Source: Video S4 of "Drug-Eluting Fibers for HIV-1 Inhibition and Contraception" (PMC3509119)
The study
The authors make polymer nanofibre meshes carrying antiviral and candidate contraceptive agents. As part of this they test several non-hormonal compounds on human sperm in solution, including glycerol monolaurate (GML), an amphiphilic food and cosmetic emulsifier reported to interact with lipid bilayers.

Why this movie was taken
It belongs to a set of four comparing sperm in PBS, in nonoxynol-9 (a known spermicide) and in two GML concentrations. Here 10 µL of 0.05% (wt/vol) GML was added to 10 µL of human swim-out sperm (a fraction enriched for motile sperm). A coverslip was added and its edges sealed with nail polish to prevent streaming. Single panel, unlabelled cells, no fluorescent marker; the methods describe phase contrast. Caption magnification 100x (methods give 200x for slide assays). The clip was taken after about 5 min of imaging; frame interval and scale are not stated, nor whether the stage was moved during recording.

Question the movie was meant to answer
What is the motility of human sperm about 5 min after mixing with this concentration of GML?

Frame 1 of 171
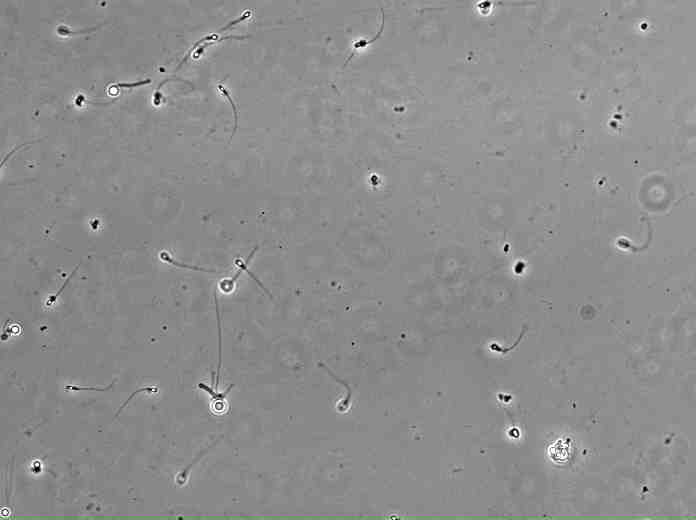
Human sperm drive themselves with a flagellum whose dynein motors, fuelled by ATP, slide axonemal microtubules so that bends travel from the midpiece toward the tip. That beat depends on an intact plasma membrane, which holds ATP inside and controls calcium and pH. GML is an amphiphile reported to interact with lipid bilayers, so the experiment asks whether sperm from a motile-enriched fraction still swim about 5 min after exposure; equal-volume mixing would bring 0.05% down to about 0.025%.

The sperm are still recognisable as whole cells: many keep a compact, phase-bright or dark-edged head joined to a long tail, so there is no wholesale dissolution. Their flagella are mostly straight or hold a single shallow arc, as in the cell near the granular round cell, but one frame cannot distinguish a stopped tail from a beating one caught mid-stroke. Some sperm lie against or end at round, ringed refractile bodies, one of which gathers several tail-like processes. These bodies could be undissolved GML droplets, swollen heads or other debris, and without a label I cannot choose. The granular round cell is probably a leukocyte or immature germ cell carried over from semen. Motility, and any GML effect on it, must be judged from later frames and the PBS control.

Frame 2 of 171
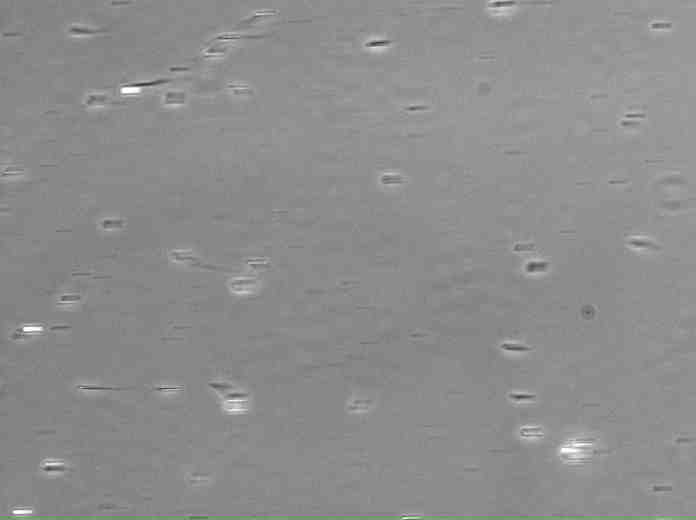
The sperm show no swimming of their own over this single-frame step. Heads, attached round bodies, free debris and the granular round cell are all smeared along one axis and displaced by about the same amount, keeping their spacing. Self-propelled sperm would head in different directions and leave the inert debris behind. One small round spot stays sharp and in place, probably dirt in the optical path, so the whole sample most likely moved under the objective; fluid streaming is less likely in a sealed chamber.

The shared shift fits sperm that are not progressing, but one frame is too short to show that GML has stopped them, and slow drift or weak twitching would be hidden. Flagella lying across the motion have faded through blur, so their loss here is not evidence of membrane damage or tail detachment. The long line running between two ringed bodies has faded the same way; at about one and a half cell lengths it is too long for one sperm tail and may be overlapping tails or a fibre. Whether the axonemes still beat needs sharp, steady frames.

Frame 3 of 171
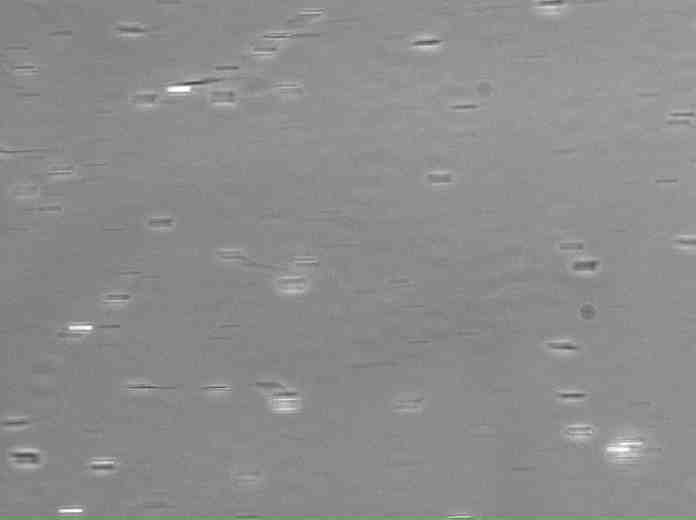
The sperm again show no displacement of their own. Heads, attached ringed bodies, debris and the granular round cell are all carried the same way by nearly the same distance, with their spacing kept. Sperm at the trailing edge are simply entering view. A second, fainter round spot also stays fixed, and cells and debris that differ in focus shift together, whereas flow would carry material at different depths at different speeds. Both support stage movement over streaming.

This is still weak evidence that GML has stopped the cells. In the companion PBS clip clear swimmers advance about a tenth to a fifth of a cell length per frame. If the two clips share a frame interval, which is not stated, a vigorous sperm here would start to shift against its neighbours, but a single smeared step cannot settle it. The dark rod held obliquely beside the bright body keeps its line, yet it is thicker and about three times darker than the flagella and only a little over half a cell long. It may be a fibre or a coated tail, so it says little about axonemes. Flagellar activity and membrane state remain unresolved.

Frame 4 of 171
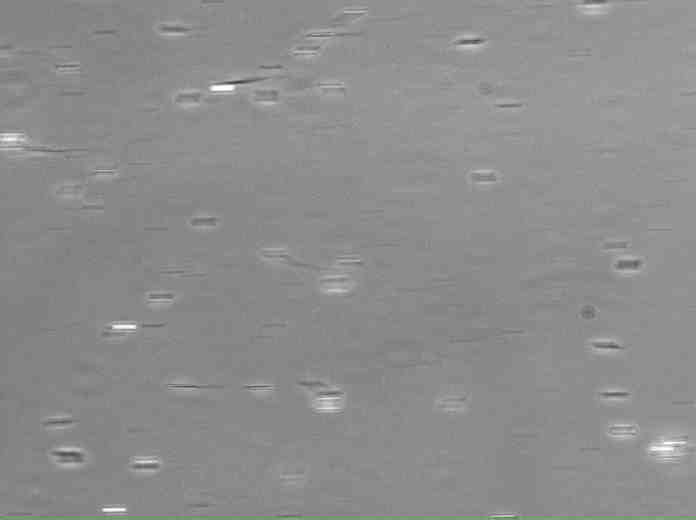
The sperm still show no movement of their own. Heads, ringed bodies, free debris and the granular round cell are all carried together by nearly the same distance, while the two fixed spots stay put, so the stage movement continues. Over the intervals so far, no cell has visibly pulled ahead of, lagged behind or veered from its neighbours. That fits sperm that are not progressing, though so few frames would still miss slow swimmers.

The dark rod beside the bright body again keeps its oblique line, but because it may not be a flagellum its stillness is no test of dynein activity. A bright refractile body has now entered view with a long, nearly straight, thin tail alongside it, probably a sperm attached to or overlapping such a body and a fairer place to look for a beat. Whether GML caused this association, or has opened the membrane and let ATP escape, cannot be read from these frames.

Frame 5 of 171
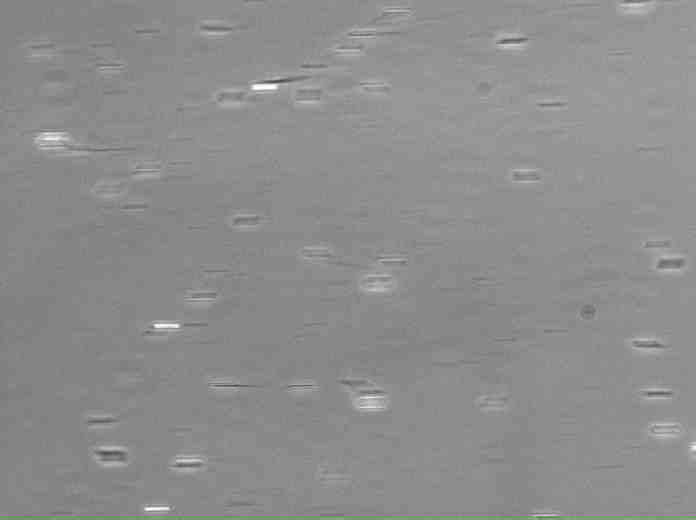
The sperm still show no progress of their own: heads, attached bodies and debris all shift by nearly the same distance while the fixed spots stay put, so the stage is still moving. Over the last three steps about thirty heads, bodies and specks have kept their relative places to within about a fifteenth of a cell length. Sperm swimming as in the companion PBS clip would have moved a quarter to half a cell length in that time, if the frame intervals match, so vigorous progress is already unlikely. The bright body at the leading edge is carried out of view with the rest.

A few flagella now give slightly better evidence. The tail beside the bright body that has just come fully into view, and the tail of a lone sperm in the lower part of the field, lie almost along the movement, so blur smears them lengthwise but should not hide sideways bends. Both stay thin and keep nearly the same line relative to their heads or bodies. Tethered human sperm beat at about 20 Hz with wide tail excursions (PMC5680276), so these axonemes are probably not beating strongly, though slight twitching could be missed. Lost ATP or disturbed ion balance after GML acts on the membrane could explain this, but the movie shows neither.

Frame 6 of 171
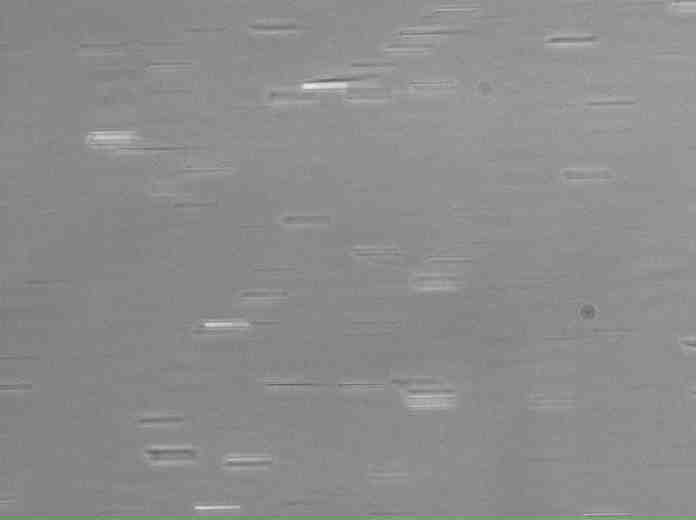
The sperm again show no swimming of their own. Heads, ringed bodies and debris keep their spacing and move together, now farther and with longer smears than before, while the two fixed spots stay put, so the stage has sped up rather than the cells. Their streaks are also parallel and of similar length, with none tilted or stretched as a fast swimmer crossing the movement might be. This is only a coarse test, because the stage now outpaces any plausible swimming stroke and would swamp slow progress.

The flagellum beside the large bright body and that of the lone sperm lower down still run as thin, nearly straight lines along the movement. Another interval without sideways spread modestly supports axonemes that are not beating strongly, though weak twitching remains possible. Fainter tails have blurred into the background, so their disappearance does not indicate detachment or membrane lysis by GML.

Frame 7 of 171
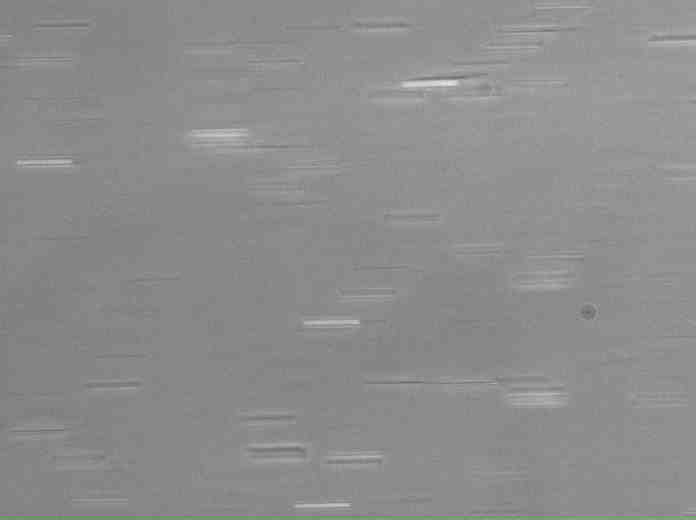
The sperm still show no swimming of their own. Heads, ringed bodies and debris across the field advance by almost the same distance, about twice as far as last time, while the clearer fixed spot stays put. Their smears have lengthened only a little, so the stage has sped up slightly and an exposure was probably not recorded in between. Cells entering at the trailing edge are carried in with the rest. No streak visibly tilts or departs from its neighbours, but the smears make this a coarse test of progression.

The flagellum beside the large bright body again stays a narrow line at the same offset from it, with no sideways spread, which weakly supports an axoneme that is not beating strongly. The lone sperm lower down now seems to run unbroken into the ringed body beside it, but longer smearing closes that gap, so this is not evidence of new attachment. Whether GML has stopped the tails or permeabilised membranes remains unanswered until the field comes to rest.

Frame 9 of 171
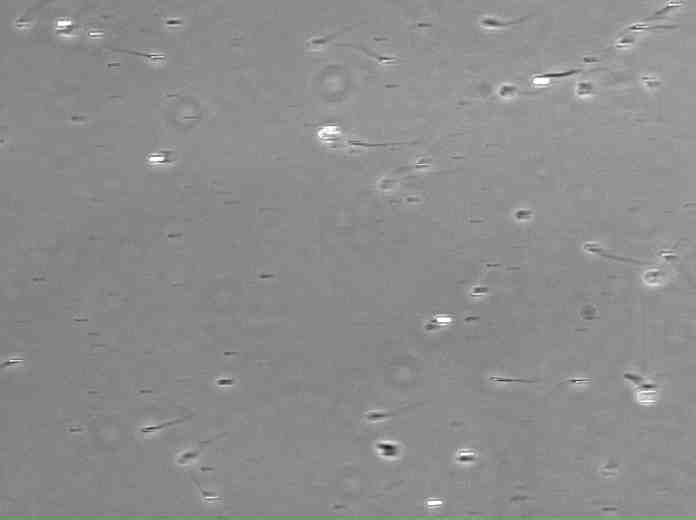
The sperm still show no swimming of their own, and the evidence is a little better now that the stage is slowing and the smears have shortened. Heads, bright bodies and debris have all been carried nearly the same distance past the fixed spot. Sperm whose heads face opposite ways moved alike, whereas swimmers would tend to pull ahead or fall behind according to heading. The frame in between only repeats the previous one, so this is a single new step and cannot exclude slow progress.

Many flagella are visible again, joined to their heads, confirming that they had been lost to blur rather than shed or dissolved. Most are straight or gently arced, without the deep bends of a vigorous beat, which fits quiet axonemes but remains a snapshot. The apparent bridge from the lone lower sperm to the ringed body has resolved into separate objects, with another sperm between them. Whole cells persist, but this does not show that their membranes are still sealed after GML exposure.

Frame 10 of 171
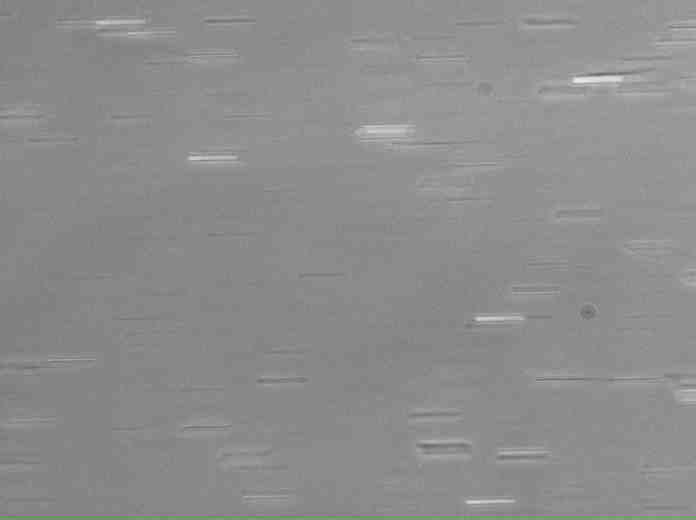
The sperm show no swimming of their own over this interval. Heads, bright bodies and debris across the field have jumped about the same distance in the same direction, each drawn into a streak of similar length, while the two fixed spots stay sharp, so long smears again mask any swimming stroke. The slowing in the last note was only a brief lull, and the field is not yet settling.

The flagellum beside the large bright body lies nearly along the movement and still traces a narrow line at about the same offset, with no obvious sideways spread. This again weakly favours an axoneme without a strong beat, but cannot exclude twitching. The dark rod beside the other bright body also keeps its line, but it may not be a flagellum and adds nothing. The lone lower sperm and its neighbour now seem joined in one line, which is overlapping smear rather than attachment. Other tails have faded through blur, so nothing here indicates flagellar loss or membrane lysis by GML.

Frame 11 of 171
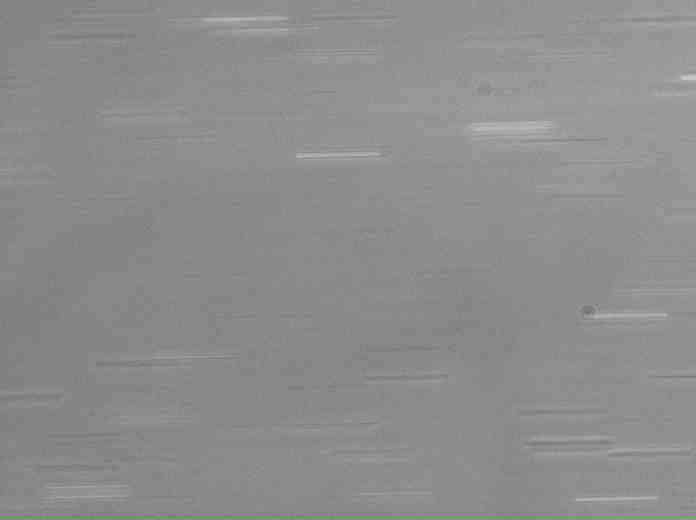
The sperm show no swimming of their own, and this interval says even less about motility because the stage has sped up again. Heads, bright bodies and debris throughout the field have been carried the same distance, with streaks nearly twice as long as before, while the two fixed spots stay put. A progressing sperm would differ from its neighbours by only a small fraction of that shift, so the shared movement cannot show that GML has stopped them.

The flagellum beside the large bright body still traces a narrow line at about the same offset, which remains weakly consistent with an axoneme that is not beating strongly. The other bright body and its dark rod have mostly been carried out of view. Another bright body now overlaps the clearer fixed spot in projection, which is not attachment. Most other tails are too smeared to judge for beating or damage.

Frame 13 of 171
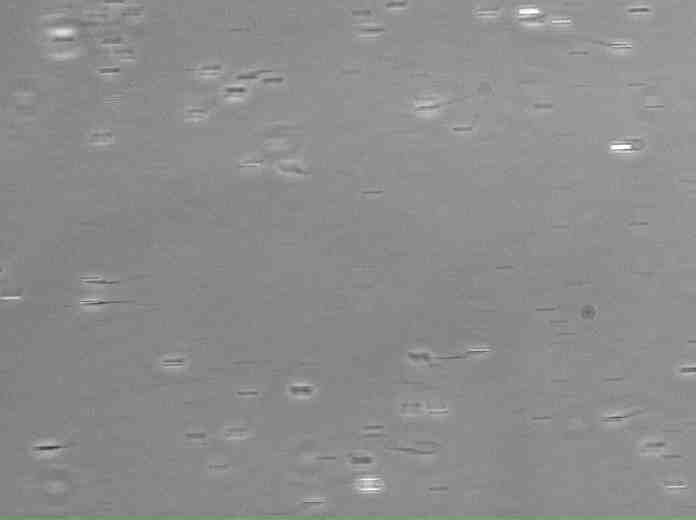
The sperm still show no swimming of their own. The intervening frame repeats the previous one, so this is one long step, in which the field has moved nearly five cell lengths. Heads and bright bodies that can be matched have travelled the same distance and kept their spacing, including the pair now joined by a thin tail-like line low in the field. Swimmers of different headings should start to separate, but one step and residual smear would still hide slow progress.

The smears have shortened again, so flagella reappear on cells already present and on others newly carried in. The haloed sperm near the fainter fixed spot holds its tail obliquely, another lower down has a shallow arc, and two newcomers have nearly straight, parallel tails. None shows the deep bend of a vigorous beat, which fits quiet axonemes but remains a snapshot. The large bright body and its tail have left view, ending that comparison, and the clearer fixed spot is free again, confirming mere overlap. Whether GML has opened the membranes or depleted ATP remains unseen.

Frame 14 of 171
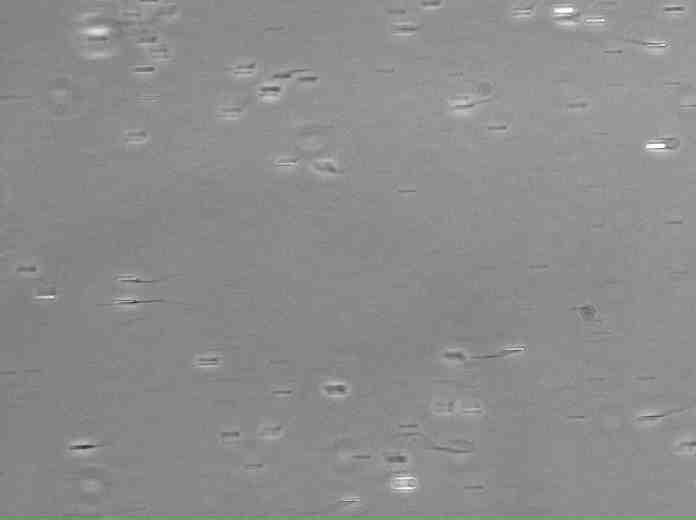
The sperm give somewhat better evidence of quiet flagella here, because several tails can be compared across consecutive frames. The parallel pair keep the same nearly straight lines, the lower tail near the field's edge keeps its shallow arc, and the thin line joining the low pair of bodies keeps its slight bend. If the camera ran near video rate (a guess), an axoneme beating at 10–20 Hz would advance through a large part of its cycle between frames, and it is unlikely that several cells would all return to the same shape. Strong beating in these cells is therefore improbable, though small twitches would be lost in the remaining smear.

Swimming is still not evident: heads, bright bodies and debris moved together past the two fixed spots, with spacing kept. A small dark object and the haloed sperm's tail now overlap these spots only in projection. Whether GML caused the quiet state, through membrane leakage or otherwise, needs the PBS comparison.

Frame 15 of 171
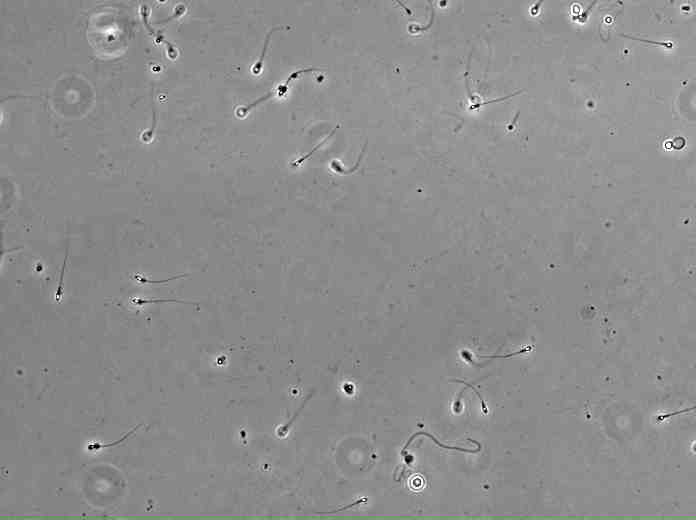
The sperm look immotile in the first nearly sharp view. With the stage slowing, flagella lying in every direction, including across its movement, have reappeared as thin lines, often traceable close to the tip. An actively beating tail would more likely show deep bends or smeared outer segments, so most axonemes here are probably still. The parallel pair keep their straight and gently curved shapes from the last frame. Heads and debris still shift together by a similar small amount, leaving no sign of swimming.

Several ringed bodies now resolve as rounded sperm heads with their own tails, so calling them mainly droplets or debris looks wrong for these; focus, an end-on view or swelling could explain the shape. The line joining the low pair is one sperm's flagellum ending near the other head. A long sinuous thread near the lower ringed body exceeds a normal tail and may be overlapping tails or a fibre. Whole cells with tails persist, so immotility would not require dissolution, but membrane leakage from GML remains untested.

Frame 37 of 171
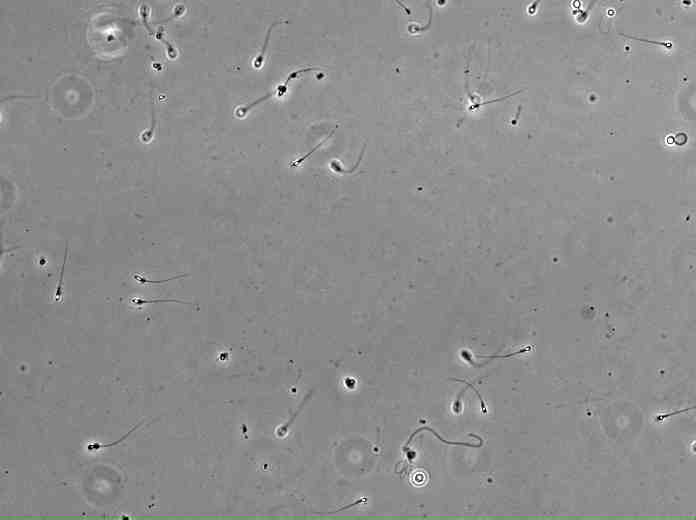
The sperm are immotile: with the stage now at rest, none swims over 22 frames, and their flagella hold their shapes. The parallel pair, the crossed pair and the two cells whose tails overlap between outward-facing heads keep the same straight lines or shallow arcs throughout. Many cells sampled repeatedly would not all keep returning to one shape if dynein were driving a beat, so these axonemes are probably inactive, apart from any very small twitch.

Many sperm stay fixed while nearby debris and tailless ringed bodies creep slowly in one shared direction, so these sperm probably rest on or stick to the glass. A few others, including one near the clumped sperm, drift with the debris without changing shape, so they are carried passively. Sticking alone would not explain still tails, because human sperm tethered by the head keep beating (PMC5680276). The tailless ringed bodies are therefore free-floating, perhaps droplets. Membrane leakage with ATP loss remains a plausible but untested cause. In the companion PBS clip many sperm swim in the same kind of sealed chamber, so the slide itself does not explain the stillness.

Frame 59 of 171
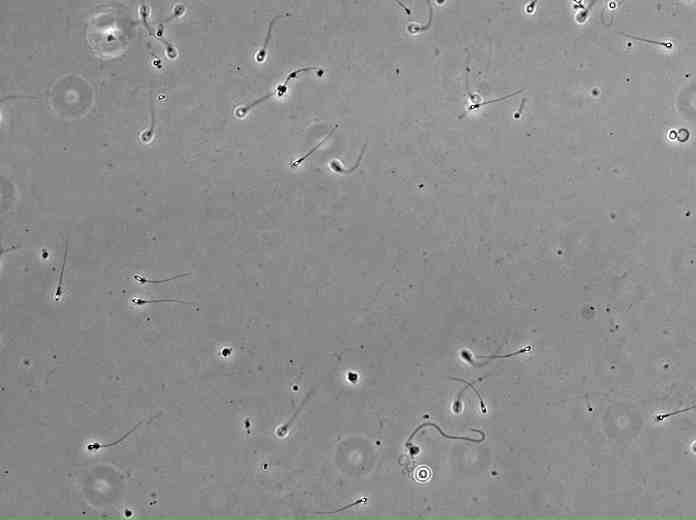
The sperm remain immotile, and the free-floating ones give the clearest evidence. The long-tailed sperm above the linked group of cells and a smaller, short-tailed one beside the clumped group are not anchored. Both creep slowly and steadily in the same general direction as the debris and paired ringed bodies, moving about a tenth of a cell length and showing no beat. A live, unattached sperm should swim across this drift, so adhesion to glass cannot explain the long-tailed cell's stillness. The short-tailed body is weaker evidence, because its stub is thick and only about a third of a cell long, so it may be a fragment or a particle.

The stationary sperm, including the parallel and crossed pairs, also hold their straight or gently curved tails. These axonemes are probably inactive; dynein may lack ATP or the right ionic conditions, but neither is measured here.

The long sinuous thread drifts with its dark end body, largely keeping its bends, so it behaves passively; the ringed body beside it slips slightly ahead and so seems not to be joined to it. Whether the thread is a fibre or joined tails remains unclear. A dark particle has merely drifted over one sperm's tail end. No new rupture or tail loss is visible, although membrane leakage could go unseen.

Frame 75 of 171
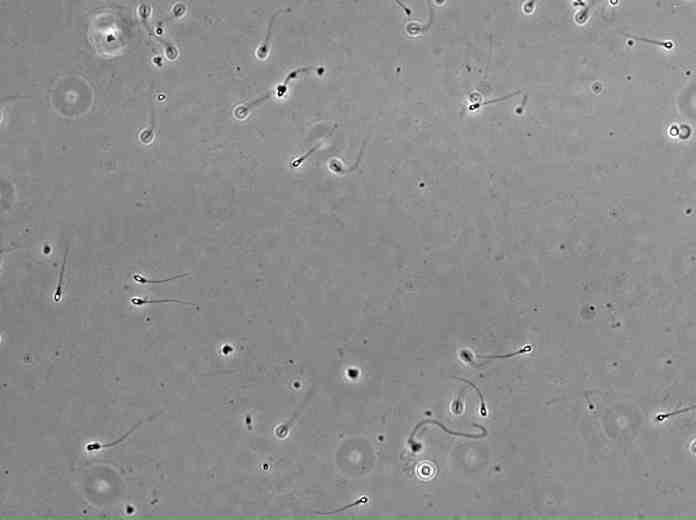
The sperm remain immotile, and the change in their heads is a focus effect rather than new GML damage. Midway through the interval, many heads turn from dark or haloed to ring-outlined while some tails fade, all at once in both resting and free cells. Swelling or lysis would be expected to spread cell by cell. This also weakens swelling as the explanation for the ringed heads seen earlier.

Flagella that stay sharp, including the parallel pair and the sharper of the two cells with overlapping tails, keep their shapes, so their axonemes still show no beat. The long-tailed free sperm above the linked group and the short-tailed one beside the clump again creep about a tenth of a cell length with the debris, ringed bodies and sinuous thread, as passive bodies would, and at about the same rate as before.

Above one sperm cluster, a faint upright tail-like line fades as another appears beside it. These are probably two tails at different depths, though a moving tail is not excluded.

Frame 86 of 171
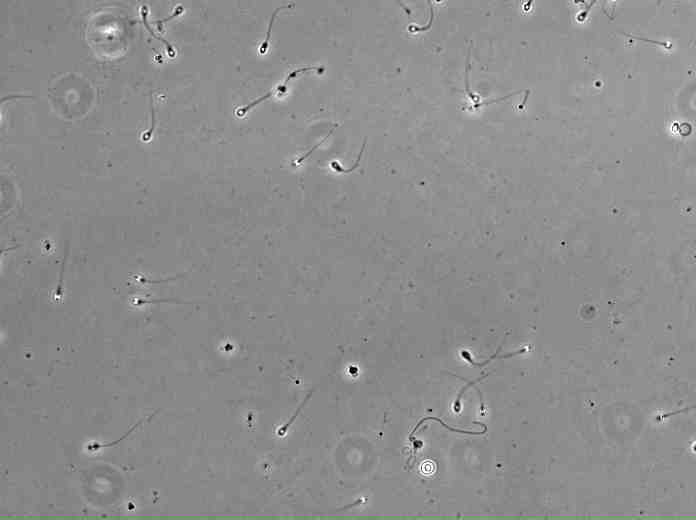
The sperm are immotile at both depths the focus passes through, so the stillness is not confined to cells on one surface. As the focal plane shifts, one group of sperm, including the parallel pair, gradually fades while another sharpens. The ringed heads become compact dark heads with whole tails, so much of their roundness was defocus, not GML-induced swelling. Stationary cells in both layers probably rest on the slide and coverslip, with the creeping debris and paired ringed bodies in the fluid between.

The newly focused flagella hold straight or curved shapes as they sharpen, consistent with axonemes that are not beating. The pair with outward-facing heads and the crossed pair now each show two crossing tails at different depths, so their apparent contact is largely projection. One upright tail above the cluster strengthens as its neighbour fades, favouring separate tails over a moving one. Heads and tails thus remain joined, but phase contrast cannot show whether GML has made their membranes leak.

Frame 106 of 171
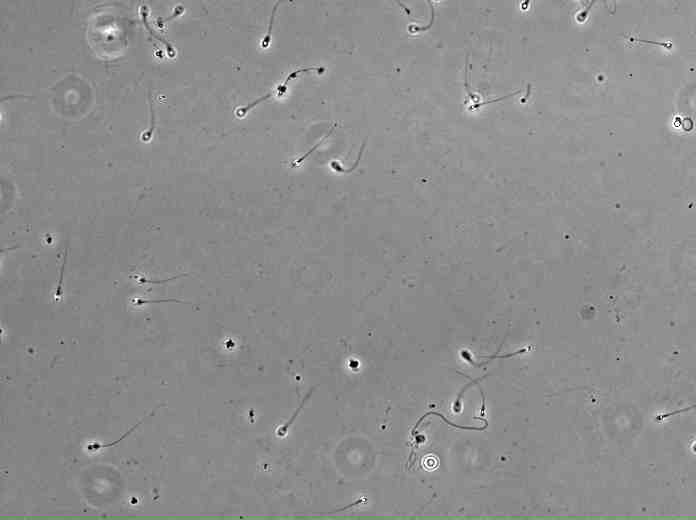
The sperm remain immotile, and the free ones still go only where the fluid takes them. The short-tailed one beside the clump and the long-tailed one above the linked group of cells both creep about a tenth of a cell length, in the same direction and by about the same amount as debris and the paired ringed bodies. A flagellum generating thrust should add its own motion to that drift; these show none, and the long tail has only turned by a couple of degrees as its tip reaches the edge of the field.

The parallel pair, crossed sperm and most other resting cells stay in place. Tails of the parallel pair and of a cell at the lower edge look longer and clearer only because focus has shifted slightly, with no sign of a travelling bend. One resting sperm near the paired ringed bodies differs: its head stays put while its straight tail, just as a drifting dark particle reaches it, begins to swing by a few degrees. Without a bend or repeated stroke this is not a beat.

Such uniform loss of swimming in a motile-enriched fraction fits a shared loss of axonemal drive, possibly from GML-damaged membranes, but heads and tails show no new breakage, and leakage is not measured.

